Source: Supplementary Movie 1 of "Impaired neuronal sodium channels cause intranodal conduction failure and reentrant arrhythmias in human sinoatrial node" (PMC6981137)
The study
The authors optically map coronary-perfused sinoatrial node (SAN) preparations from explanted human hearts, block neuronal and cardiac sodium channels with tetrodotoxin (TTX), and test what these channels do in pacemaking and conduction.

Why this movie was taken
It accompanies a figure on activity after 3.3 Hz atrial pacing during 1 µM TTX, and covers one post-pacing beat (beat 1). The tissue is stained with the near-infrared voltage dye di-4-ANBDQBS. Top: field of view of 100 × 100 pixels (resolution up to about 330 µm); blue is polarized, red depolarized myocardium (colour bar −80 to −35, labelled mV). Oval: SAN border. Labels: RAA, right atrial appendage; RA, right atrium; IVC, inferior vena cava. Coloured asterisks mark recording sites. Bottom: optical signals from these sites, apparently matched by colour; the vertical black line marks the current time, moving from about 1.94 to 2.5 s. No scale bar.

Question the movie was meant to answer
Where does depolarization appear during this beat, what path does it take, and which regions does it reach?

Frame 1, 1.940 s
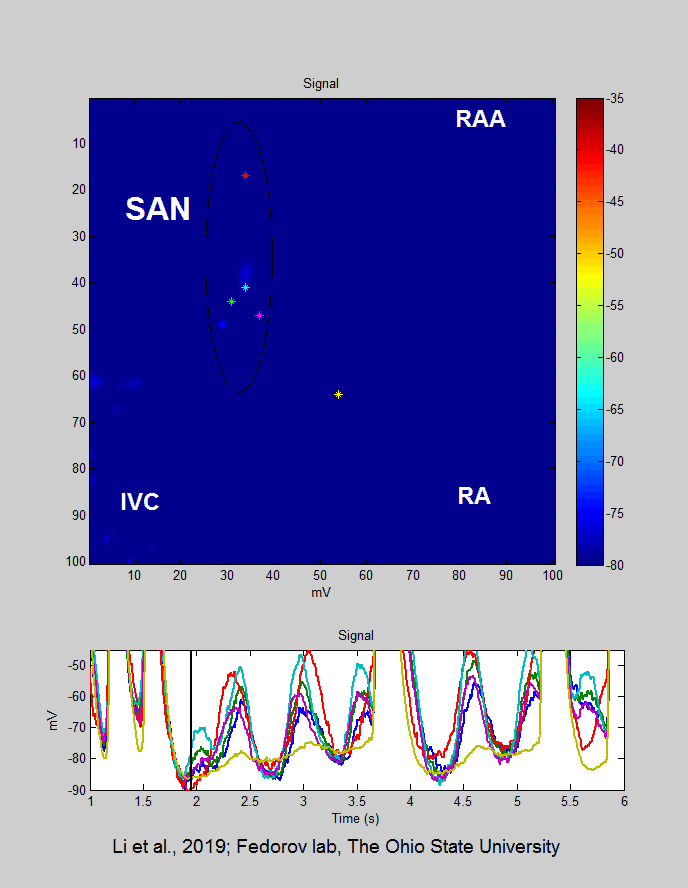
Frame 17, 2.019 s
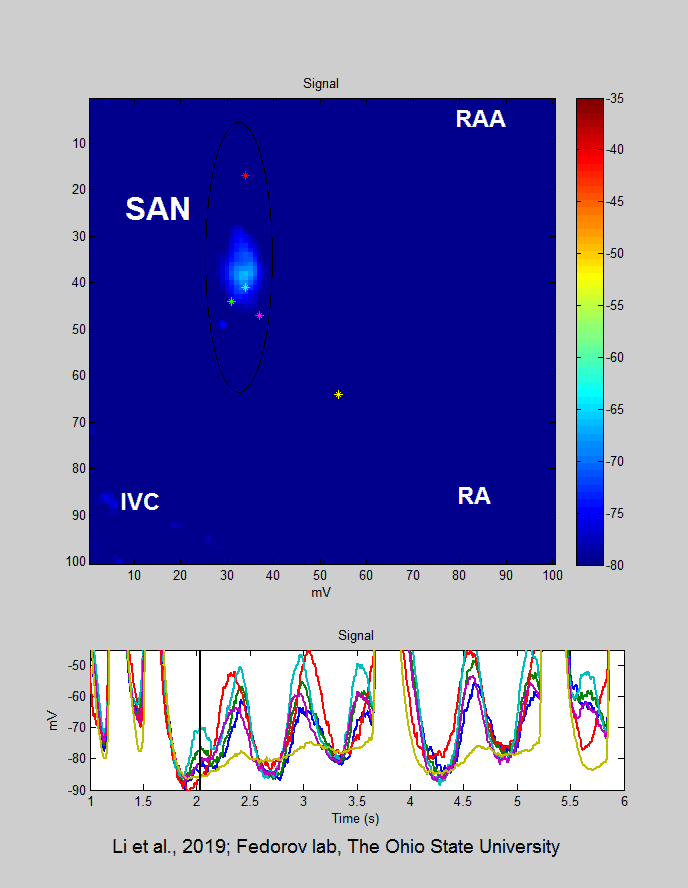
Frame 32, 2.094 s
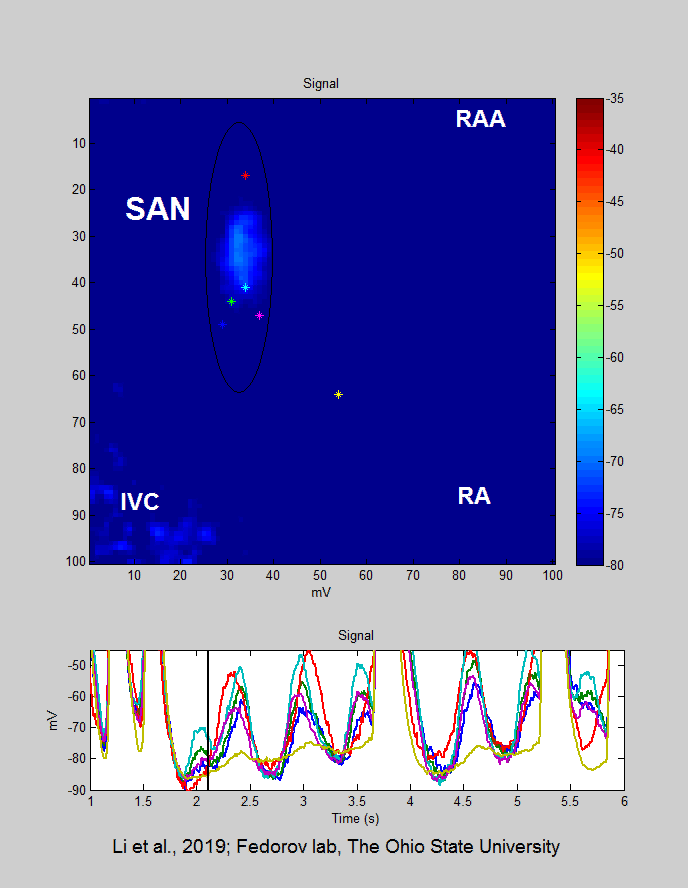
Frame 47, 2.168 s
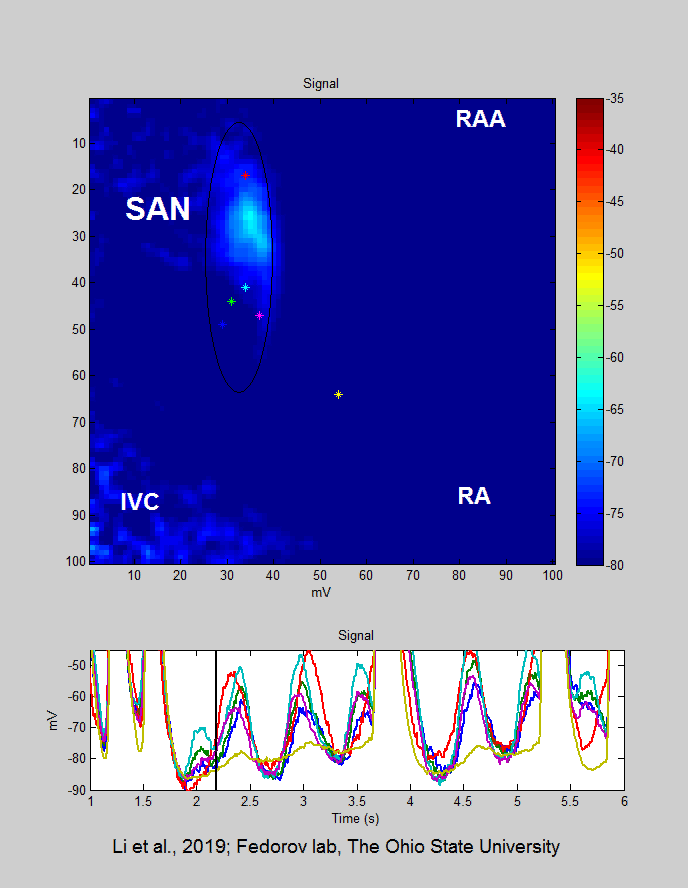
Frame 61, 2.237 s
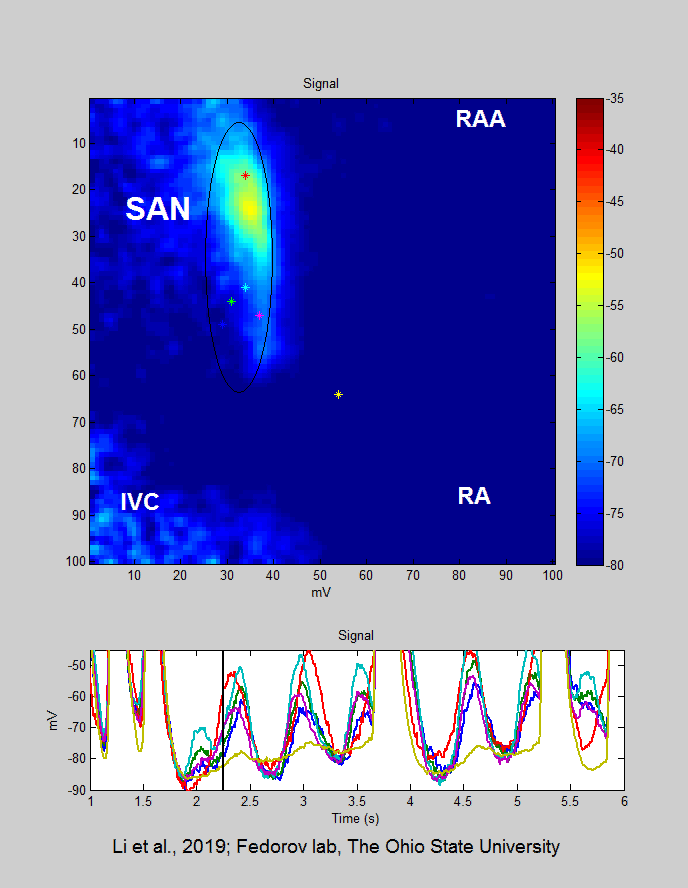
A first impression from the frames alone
The central pacemaker cluster depolarizes twice in one beat, with upper-node firing between the two responses. Seen: the central cells reach about -70 on the display scale by about 2.0 s, sag to about -76 without returning to rest while the upper node fires, then depolarize again to about -50 near 2.39 s. Inference: this could be one turn of slow intranodal reentry, in which cells that answered weakly recover enough to be re-excited by the wave coming back down the lateral edge. Other readings are a failed first response followed by a second local firing, or two tissue layers at different depths summed in one optical signal. The second response is larger than the first, which would suit a partial, early response that left many cells unexcited. The authors propose micro-reentry, so the new question is whether the images show a closed path or only a sequence.

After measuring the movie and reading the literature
Pacemaker center responds twice within one blocked beat
In one beat of one human heart pacemaker slowed by a sodium-channel blocker, the central cells answered weakly, the upper part fired, and the centre then answered strongly about a third of a second later, as the paper's own figure already shows and calls micro-reentry; a closed loop is not proven.

The human sinoatrial node is a set of pacemaker clusters wrapped in fibrous tissue. The question is whether its central cluster really depolarizes twice in the first beat after pacing under 1 µM TTX, and whether this is reentry. The evidence is one beat in one heart.

What could not be settled comes first. No closed path is shown. Cutting the lateral limb or separating depths cannot be done on a movie. The sideways step from lateral to medial tissue is fitted by two fixed waveforms at R2 0.989-0.999; a simulated continuous wave scores 0.924-0.988 and two blurred compartments 1.0, so the data lean towards compartments. A phase singularity appears only at low thresholds, mostly before the centre's second upstroke, whereas simulated loops score at both thresholds tried.

The double response itself is real. The central trace rises from about -85 to -70, sags to -76.5 at 2.16 s, then reaches -51 at 2.38 s. The decoded map agrees, with a sag six times single-pixel noise before averaging, in one compact patch. The hottest point moves from row 38 up to row 23 and back to row 38.

The order fits a slow turn. The first response climbs at about 3 cm/s, and in its middle rows two fixed sources do not reproduce it. Late activity breaks out on the upper lateral edge, runs down it, and precedes the centre by about 75 ms and the medial side by about 95 ms. The two central peaks are 0.36 s apart, against 0.57 and 0.56 s next. In the two later beats that could be timed, the lateral-to-medial lag is 10 ms, so it is not a fixed optical property. I put micro-reentry at about 50% and ordered firing of compartments at about 33%; that the lateral wave causes the second response is untested. Depth mixing stays open, since this dye samples several millimetres in rabbit ventricle.

The pair with a silent atrium is seen in 1 of 9 printed beats; beats 3 and 6 also show paired central peaks, around an atrial action potential. Movie 2 shows no such isolated pair.

The paper already has this. Fig. 4b plots the small and large humps with arrows, and Fig. 4c draws the loop. The reply to reviewers gives the mechanism. The published 186 ms map seems to start at the lateral breakout and omit the first response (inference). Similar reentry was described earlier in dog nodes, reviewed in PMC4325882.

Verdict: observation confirmed, reentry plausible but undecided, finding in the source paper.

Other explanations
(1) Ordered firing of weakly coupled compartments without a closed path, the centre's second response being its own delayed or electrotonically hastened firing. About 33%. For: blur test closer to two compartments than to a continuous wave; phase test not robust. Against: moving ascending limb; lateral edge leads; short interval. 
(2) Two layers at different depths summed in one pixel. About 13%. For: in rabbit ventricle this dye collects 90% of its light from the first 4.8 mm (PMC4400155); spatial correlation of the two responses is only 0.52. Against: both peak at the same pixel, row 38, column 34, though that does not fix depth. It can coexist with a three-dimensional loop. 
(3) Artefact: motion, noise, repolarisation of the last paced atrial beat, colour clipping. About 4%. Against: compact patch above noise; RA trace near its floor during the first response; unclipped trace and published extracted signals both keep the pair. For: small extra humps also occur in cyan during pacing in Fig. 4b.

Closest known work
Nearest: PMC6981137 (opened): same heart, same beat, same double trace and same explanation. Left as new: only the measured amplitudes and times, and the caution that the loop is not proven. PMC4325882 (opened): review of canine SAN macro-reentry turning into micro-reentry on fibrotic strands after tachypacing, with exit block (Glukhov et al. 2013); different species, no sodium-channel block. PMC1502043 (opened): review of sinus echoes (Han 1968) and intranodal circuits (Allessie and Bonke 1979); same idea, evoked by premature stimuli in rabbit. PMC4400155 (opened): depth and scatter of di-4-ANBDQBS signals in rabbit ventricle; bears on the depth rival. PMC10760897 (not opened): model of human SAN compartments. The original Glukhov 2013 paper did not come up in searches; PMC3001400 is not in the open collection.

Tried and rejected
Phase singularity: the first version found nothing, but the result depends on the threshold, so it is inconclusive; null controls added in a check. Static mixing alone was first read as 'cannot tell'; a control wave showed that the test does discriminate, and it leans to compartments for the sideways step, so the reentry estimate was lowered from 60% to 50%. The simulated wave uses assumed noise and amplitude fall-off, so this is a lean and not proof. NMF with two fixed sources explains 97% of variance in the oval, which speaks against a strongly moving pattern overall but hides the misfit in the ascending limb. Maximum-slope activation was too noisy. Beat 9 and low-medial Movie 2 timings were unusable.

